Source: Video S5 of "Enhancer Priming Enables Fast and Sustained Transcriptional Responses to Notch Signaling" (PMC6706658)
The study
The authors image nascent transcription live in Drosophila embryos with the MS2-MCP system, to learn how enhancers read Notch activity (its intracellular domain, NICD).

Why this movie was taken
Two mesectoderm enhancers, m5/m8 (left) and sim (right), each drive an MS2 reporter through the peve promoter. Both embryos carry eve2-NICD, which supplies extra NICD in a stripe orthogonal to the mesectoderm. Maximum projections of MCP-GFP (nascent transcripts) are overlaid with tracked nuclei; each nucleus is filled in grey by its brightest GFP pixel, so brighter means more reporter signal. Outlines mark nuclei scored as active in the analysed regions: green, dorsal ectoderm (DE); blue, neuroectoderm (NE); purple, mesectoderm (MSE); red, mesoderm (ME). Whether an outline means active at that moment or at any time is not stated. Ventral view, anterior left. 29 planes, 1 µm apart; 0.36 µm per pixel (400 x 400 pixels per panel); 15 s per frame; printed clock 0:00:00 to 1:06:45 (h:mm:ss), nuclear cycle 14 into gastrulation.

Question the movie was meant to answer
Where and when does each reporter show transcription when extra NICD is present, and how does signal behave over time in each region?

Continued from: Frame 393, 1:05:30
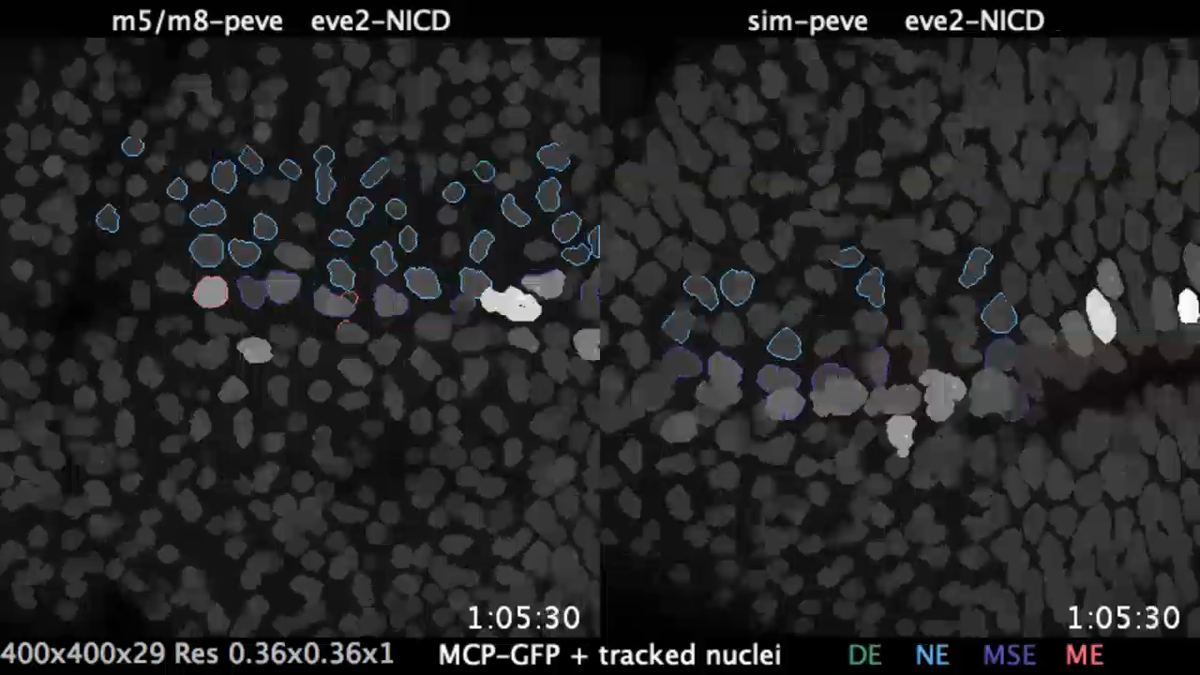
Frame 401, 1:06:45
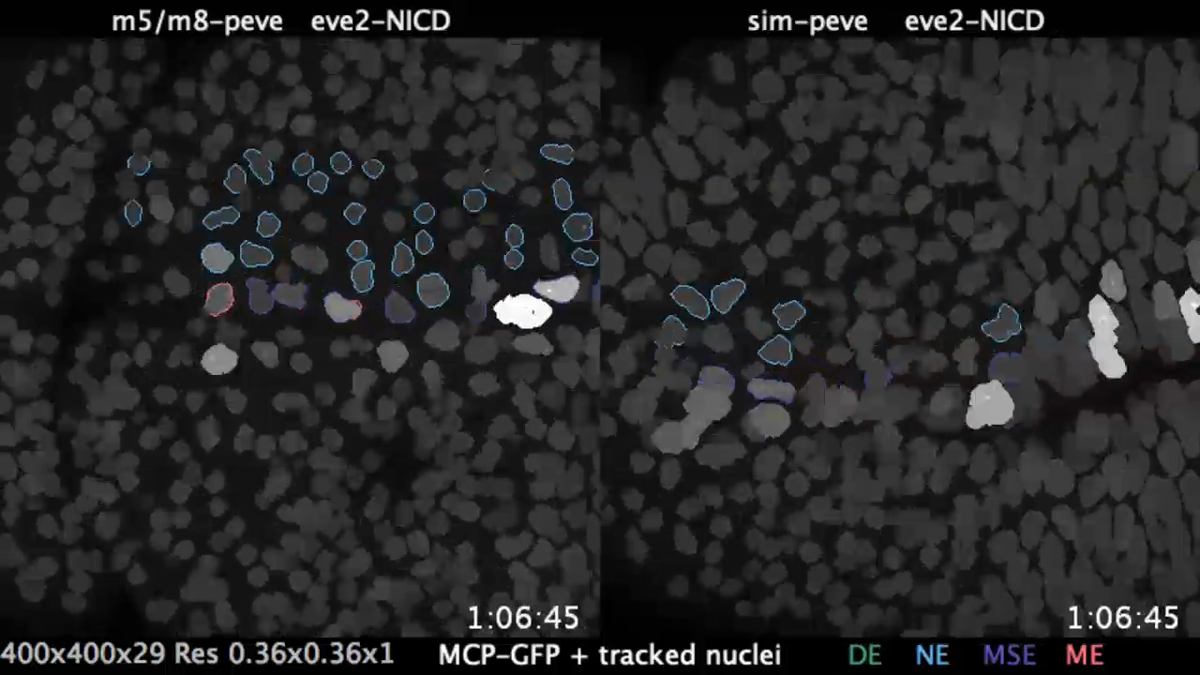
Both enhancers end the movie active in only a few cells near the midline. In the sim embryo, the middle of the stripe-side lip falls to low levels and the active nucleus across the seam is no longer evident by 1:06:00. One nucleus at the stripe's posterior edge stays raised, its swings coinciding with merging and splitting. Strong mesectodermal nuclei posterior to the stripe persist. They are still elongated interphase nuclei, whereas many cells in and beside the stripe are dividing, so their longer activity may reflect a later division as much as endogenous Notch outlasting eve2-NICD.

In the m5/m8 embryo, the posterior mesectodermal pair remains active, in large undivided nuclei. The mesoderm-outlined nucleus dims while an adjacent neuroectodermal nucleus and two opposite-row nuclei are modestly raised; most neuroectoderm is dim. Many of the surrounding nuclei are now small and paired, the products of ectodermal mitosis that histone labelling of the same embryo confirms. Division therefore probably helps end the response, although lost sim outlines limit late counts.

Across the movie, m5/m8 responded to extra NICD earlier and stayed largely off in mesoderm, whereas sim responded later but fired there too. That points to enhancer-specific NICD sensitivity and repression, with local cofactors probably shaping both.

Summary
From other work, Notch cleavage releases NICD, which joins Su(H) at enhancers that also read Dorsal, Twist and Snail. MCP-GFP shows when each reporter transcribes. m5/m8 fired a transient wave, first scattered and including mesoderm, then on the flanks to about 11:00, nearly fell silent by 14:00, then restarted at 15:30. By 21:00 it was sustained in mesectoderm and fluctuating in neuroectoderm, peaking at about 24:00 to 30:00. Sim began at about 22:15 and was sustained in neuroectoderm and mesectoderm by 32:00 to 33:30, with mesodermal firing spreading to many nuclei by 41:45 and strongest around 42:00 to 45:00. m5/m8 mesoderm stayed largely silent after the early wave. Its stripe response weakened after 30:00, fell sharply after about 38:30, reached a trough at 42:00 to 47:00, and recovered in mesectoderm at 49:00 to 51:00 as the mesoderm invaginated. m5/m8 mesectoderm outside the stripe brightened over the same period. Sim activity contracted to the furrow lips, where mesoderm and mesectoderm were hard to separate. From about 1:01:00 the ectoderm entered mitosis, and by 1:06:45 both reporters were active in only a few cells near the midline.

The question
Largely yes. With extra NICD, m5/m8 responds in neuroectoderm and mesectoderm from 15:30, dips before gastrulation, and recovers mainly in mesectoderm. Sim responds from about 22:15 in both regions and in mesoderm, before its neuroectoderm fades. In dorsal ectoderm both reporters fire, but in few nuclei and irregularly: m5/m8 at about 23:00 to 36:00 and sim at about 30:00 to 43:00. In this study's embryos without eve2-NICD, mesectodermal firing starts no earlier than about 26 to 28 minutes and stays in narrow lines, so the earlier and wider firing here is attributable to extra NICD. The 0:41:45 frame shows the contrast best; 0:50:45 shows firing on both flanks. Outlines already surround dim nuclei at 0:00:00, so they do not mark current activity. One embryo per enhancer, merged nuclei and lost tracking limit timing comparisons and late counts.

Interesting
1. m5/m8 fires early, pauses, then restarts. The first wave also occurs in cycle 13 and, more briefly, in an embryo without eve2-NICD that probably carries the same reporter, so it does not need extra NICD; it may rely on Dorsal and Twist. The pause is clear, its cause a guess. Test by imaging Notch-deficient embryos and reporters with mutated Su(H), Dorsal or Twist sites.

2. m5/m8 mesectoderm in the stripe has two peaks, with a trough just before invagination, while mesectoderm outside the stripe keeps firing. The same profile is reported for this combination, and its second rise depends on gastrulation movements rather than Notch cleavage (PMC9183233). Confidence in the pattern is high; the cause of the trough (falling NICD, feedback perhaps through E(spl) repressors, or changing cofactors) is a guess. Test by measuring NICD live, removing E(spl) genes and blocking invagination.

3. Sim fires in mesoderm where m5/m8 stays largely dark, and lags m5/m8 under ectopic NICD, although both start at similar times outside the stripe. Its enhancer may need more NICD yet be less sensitive to Snail, or Snail may have weakened by the time it responds. Confidence is high before folding, when nuclei are separable, and lower at the furrow lips. Test by exchanging or mutating Snail sites, measuring Snail alongside MS2, and marking mesoderm independently.

